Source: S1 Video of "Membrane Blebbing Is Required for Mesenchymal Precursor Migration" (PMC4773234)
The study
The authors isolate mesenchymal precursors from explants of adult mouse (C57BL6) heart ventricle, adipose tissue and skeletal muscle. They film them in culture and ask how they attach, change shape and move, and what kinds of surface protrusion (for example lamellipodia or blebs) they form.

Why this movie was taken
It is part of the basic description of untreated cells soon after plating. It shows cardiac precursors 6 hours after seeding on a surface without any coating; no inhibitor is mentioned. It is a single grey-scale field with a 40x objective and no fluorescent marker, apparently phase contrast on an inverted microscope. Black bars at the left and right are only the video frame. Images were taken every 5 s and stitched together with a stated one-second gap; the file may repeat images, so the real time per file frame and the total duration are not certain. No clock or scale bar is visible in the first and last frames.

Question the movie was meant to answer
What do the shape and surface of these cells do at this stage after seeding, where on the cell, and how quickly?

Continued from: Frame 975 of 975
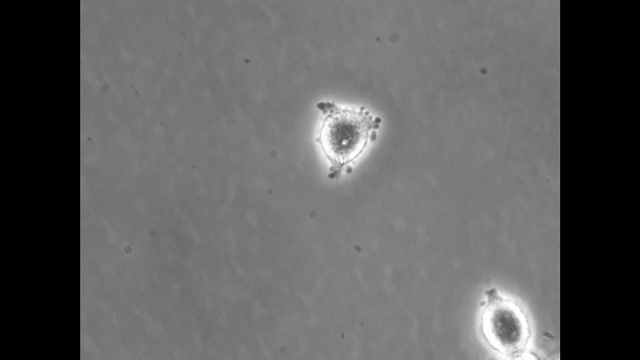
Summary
These cardiac precursors remain thick and poorly spread six hours after seeding, and their visible protrusions are blebs rather than lamellipodia. In other cells, internal pressure drives cytosol beneath membrane that has come off the actomyosin cortex, then rebuilt cortex contracts and pulls it back, typically after 10–30 s of expansion and over 1–2 min [PMC4632591]. That cycle probably operates here, though neither actin nor pressure was visible.

Each image is held for about 25 file frames, so 975 frames are 39 images, nominally three minutes at 5 s each. The central cell begins with blebs at its two ends, has small ones along both flanks by frames 199–349 (about 35–65 s), then quietens its flanks by 475–527 (about 90–105 s). Three corners stay active to the end, filling, lobing and withdrawing out of phase. New blebs often break out beside ones that seem to be closing, as at frames 651 and 899. The spindle-shaped neighbour remodels a small cluster at one tip. Both cell bodies stay in place.

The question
The movie answers shape and location clearly, speed only partly. The central cell keeps a compact, rounded-triangular body without spreading, moving or forming a visible lamellipodium (compare frames 1, 527 and 975). Its three corners hold about two thirds of the projected bleb area at frame 349, when flank blebs are common, and about nine tenths from frame 475 on; the neighbour blebs mainly at its free tip. New blebs can fill within one image step, nominally 5 s (375–377, 825–827). Some withdraw over roughly 15–40 s: the first large corner bleb fades over frames 1–201, another shrinks over 377–475. Others collapse or break up within one step. Loose particles drift about twice as far as usual in the steps at 199–201 and 925–927, so the most abrupt collapses there probably span a longer real gap. Sampling is too coarse to measure expansion, and these are not firm rates. Without markers, the mechanism remains inferred.

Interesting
1. The central cell reuses the same corners, although individual blebs come and go. Corners may have weak membrane–cortex attachment or stronger contraction, perhaps near adhesions. I am confident of the recurrence, unsure of the cause. Imaging actin, myosin, ezrin and adhesions together, then strengthening membrane tethering with active ezrin, would test it.

2. Adjoining blebs sometimes shrink and fill together (frame 201), yet a full-sized bleb can appear while its neighbour keeps most of its size (377). Cytosol may pass between blebs in some cases and come from the cell body in others. In zebrafish germ cells, cytoplasm flows into an inflating bleb while distant parts of the cell retract, without net volume change [PMC6391022], so the source need not be adjacent. Confidence is low, because overlap looks similar. Photoactivating a cytosolic dye in one bleb, with subsecond three-dimensional imaging, would trace flow.

3. The neighbour blebs mainly at the tip opposite its contact with another cell. Contact or cell polarity might stabilise the other end. Confidence is low: this is one cell, and the contact lies at the field edge. Comparing bleb positions in many isolated and touching cells, and after separating pairs, would test it.

